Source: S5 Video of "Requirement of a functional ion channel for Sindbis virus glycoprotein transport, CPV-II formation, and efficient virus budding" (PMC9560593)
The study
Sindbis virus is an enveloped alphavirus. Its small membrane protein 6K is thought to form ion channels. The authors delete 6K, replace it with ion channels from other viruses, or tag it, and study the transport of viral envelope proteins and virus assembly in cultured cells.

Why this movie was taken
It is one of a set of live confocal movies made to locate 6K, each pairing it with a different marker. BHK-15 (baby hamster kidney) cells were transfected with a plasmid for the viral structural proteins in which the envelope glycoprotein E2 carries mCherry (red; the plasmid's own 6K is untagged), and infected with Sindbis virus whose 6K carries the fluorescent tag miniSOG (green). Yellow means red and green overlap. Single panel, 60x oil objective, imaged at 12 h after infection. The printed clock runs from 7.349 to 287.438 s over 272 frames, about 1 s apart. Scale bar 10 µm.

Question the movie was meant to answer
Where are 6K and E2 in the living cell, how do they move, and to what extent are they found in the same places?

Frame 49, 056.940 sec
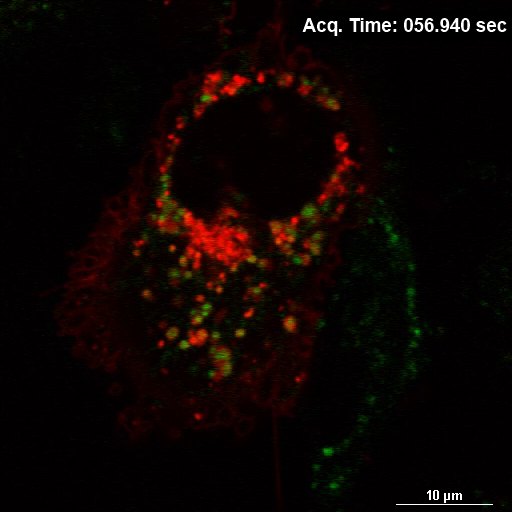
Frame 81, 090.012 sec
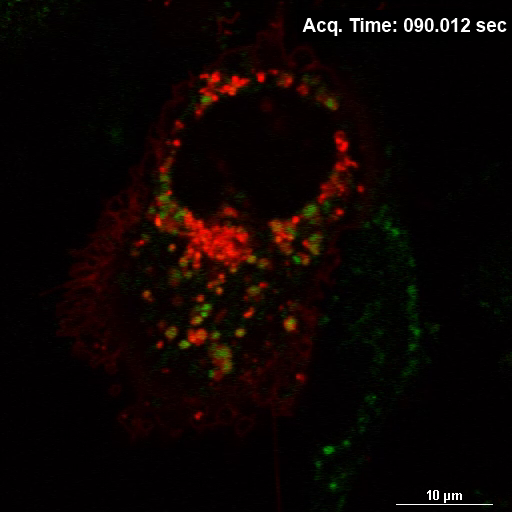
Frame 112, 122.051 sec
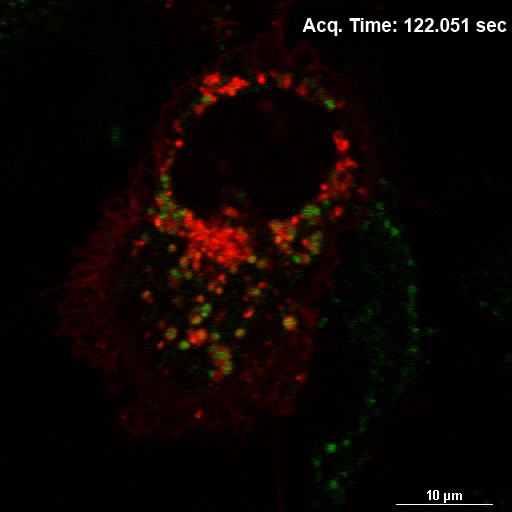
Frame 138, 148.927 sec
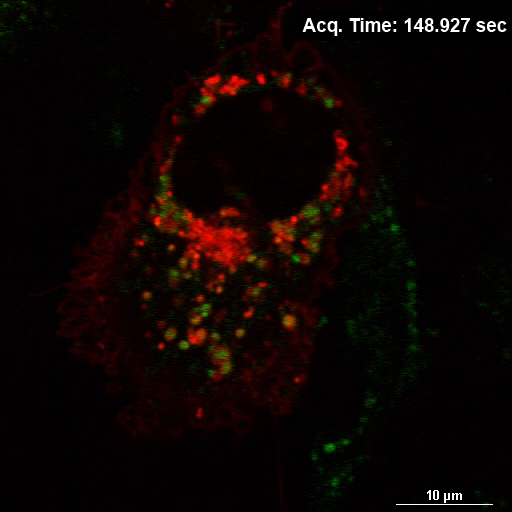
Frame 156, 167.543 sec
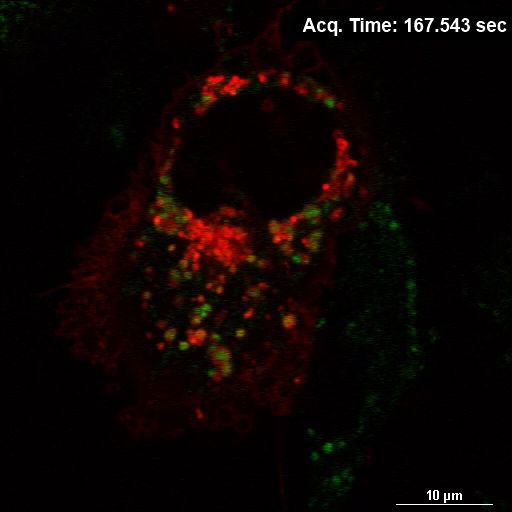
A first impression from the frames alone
The only clear long-range run carries E2 inward, as a tubule, without evident 6K. Seen: a faint E2-mCherry strand appears beside static carriers at about 109 s, runs some 6 µm toward the nucleus with its front near 0.8 µm/s, rounds up, and is no longer separate from the cluster by about 140 s. No comparable outward run is resolved in 280 s. Established: this speed suits microtubule motors, and tubular carriers serve endosome-to-Golgi retrieval. Inference: some E2 may recycle to the trans-Golgi while 6K stays behind, so retrieval could be a sorting step. A single event cannot give a traffic direction, and dim 6K could be missed.

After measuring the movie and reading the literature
Virus envelope protein drawn inward in thin tube
Once, in one infected cell, a thin tube carrying the viral envelope protein E2 was drawn out at a vesicle that held both E2 and the small viral protein 6K, stretched toward the cluster beside the nucleus and broke free, with no detectable 6K in its shaft.

What is missing comes first. This is one event in one cell, in 1 of 5 movies examined. No marker names the donor or the cluster, no drug tests a motor, and no z-stack exists. The one test of repetition that could be run went against generality: in S6 and S7, where one virus carries both labels, the detector found no E2-only run inside the cell. The runs with measurable green held both proteins, and the low-green ones lay at the cell surface or fringe; two were viewed and were filopodia, three were judged by position.

The event itself is real. Just after 107 s an E2-mCherry strand grows from the edge of a carrier where E2 and 6K lie together. Its front covers about 5.5 µm in 8 s, 0.66 µm/s, toward the cluster beside the nucleus. For several frames it spans from the donor almost to the cluster. Then the base lets go, the tube shortens into its leading end, and a round spot forms at the cluster's edge. It is extension, release and recoil, not a free carrier on a run. The spot is later lost against the cluster; fusion is not shown.

The red donor body makes its largest excursion of the movie while the strand is attached, which argues against a strand merely passing over it. The green patch also shifts, but such shifts occur at other times and begin slightly earlier, so an abutting red-only organelle remains possible.

Green in the shaft is within noise, and a quarter of the E2 signal would have been found in at least 85% of trials. A tenth would usually be missed in the upper shaft, and one background choice leaves a small positive value below. The shaft is therefore strongly 6K-poor rather than proved free of it. Why is untested: 6K may be sorted, trapped on inner membranes, or low because plasmid E2 and viral 6K come from separate polyproteins.

Inward is not a rule either: S2 has an E2 run of about 12 µm outward.

The source paper reports co-localisation on dynamic vesicles, not this event. Sorting tubules moving inward with dynein are known for host cargo, and E2 has been filmed moving outward. This is a new viral example of a known process; retrieval to the TGN is one of several equal readings. Repeats with a dual-label virus, TGN and lysosome markers and fast volumes would decide.

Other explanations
Where it came from:
1. Abutting red-only organelle at the same site, 20%. For: red and green patches lie side by side; green excursion is within its usual range. Against: green bulges into the neck.
2. Strand passing above or below, 10%. Against: starts at the donor edge, and the red body moves most exactly then.

What it is:
3. Tubule exchange between late endosomes or lysosomes, 35%. For: round red bodies, acid-stable mCherry. No marker, so untested.
4. Post-Golgi or recycling tubule of other kind, 35%; E2 retrieval to TGN, 30%.

Why green is low:
5. 6K held on inner membranes or in the lumen, so any thin tube lacks it: as likely as active sorting; untested.
6. Dim green missed: about 10% for quarter-donor level or above; near G/R 0.1 it cannot be excluded in the upper shaft.
7. Drift, focus or codec artefact: under 2%.

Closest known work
Nearest opened: PMC2714578 (passages), retromer SNX tubules and carriers moving toward and away from the TGN, inward moves coupled to dynein. Same kind of behaviour; host markers, no alphavirus.
PMC4690852 (passages): mCherry-E2 Sindbis in BHK cells, vesicles moving outward to the plasma membrane. Same tag and cell type; no 6K label, no inward tubule in the passages read.
PMC12197650 (passages): review noting E2 at the surface while 6K is internal; steady state, not a live event.
PMC4231165 (abstract): retromer returns endocytosed HIV-1 Env to the Golgi.
PMC12459091 (abstract): lysosomal tubules under opposing motor adaptors.
Left as new: one filmed inward E2 tubule with 6K-poor shaft. Searches on alphavirus with retromer, SNX or Rab11 gave no match.

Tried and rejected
First census missed the known event and was dropped; the second recovers it. My earlier argument that both colours of the donor are specially displaced is withdrawn for green, which fails its null. Two low-green candidate repeats, in S6 and S7, proved to be filopodia. Corridor totals (7,700 at peak, about 4,000 in the spot) were not used for cargo balance: donor movement and out-of-focus parts are mixed in. The donor's 8% red drop was not read as cargo loss. 'Inward only' rejected as a rule.

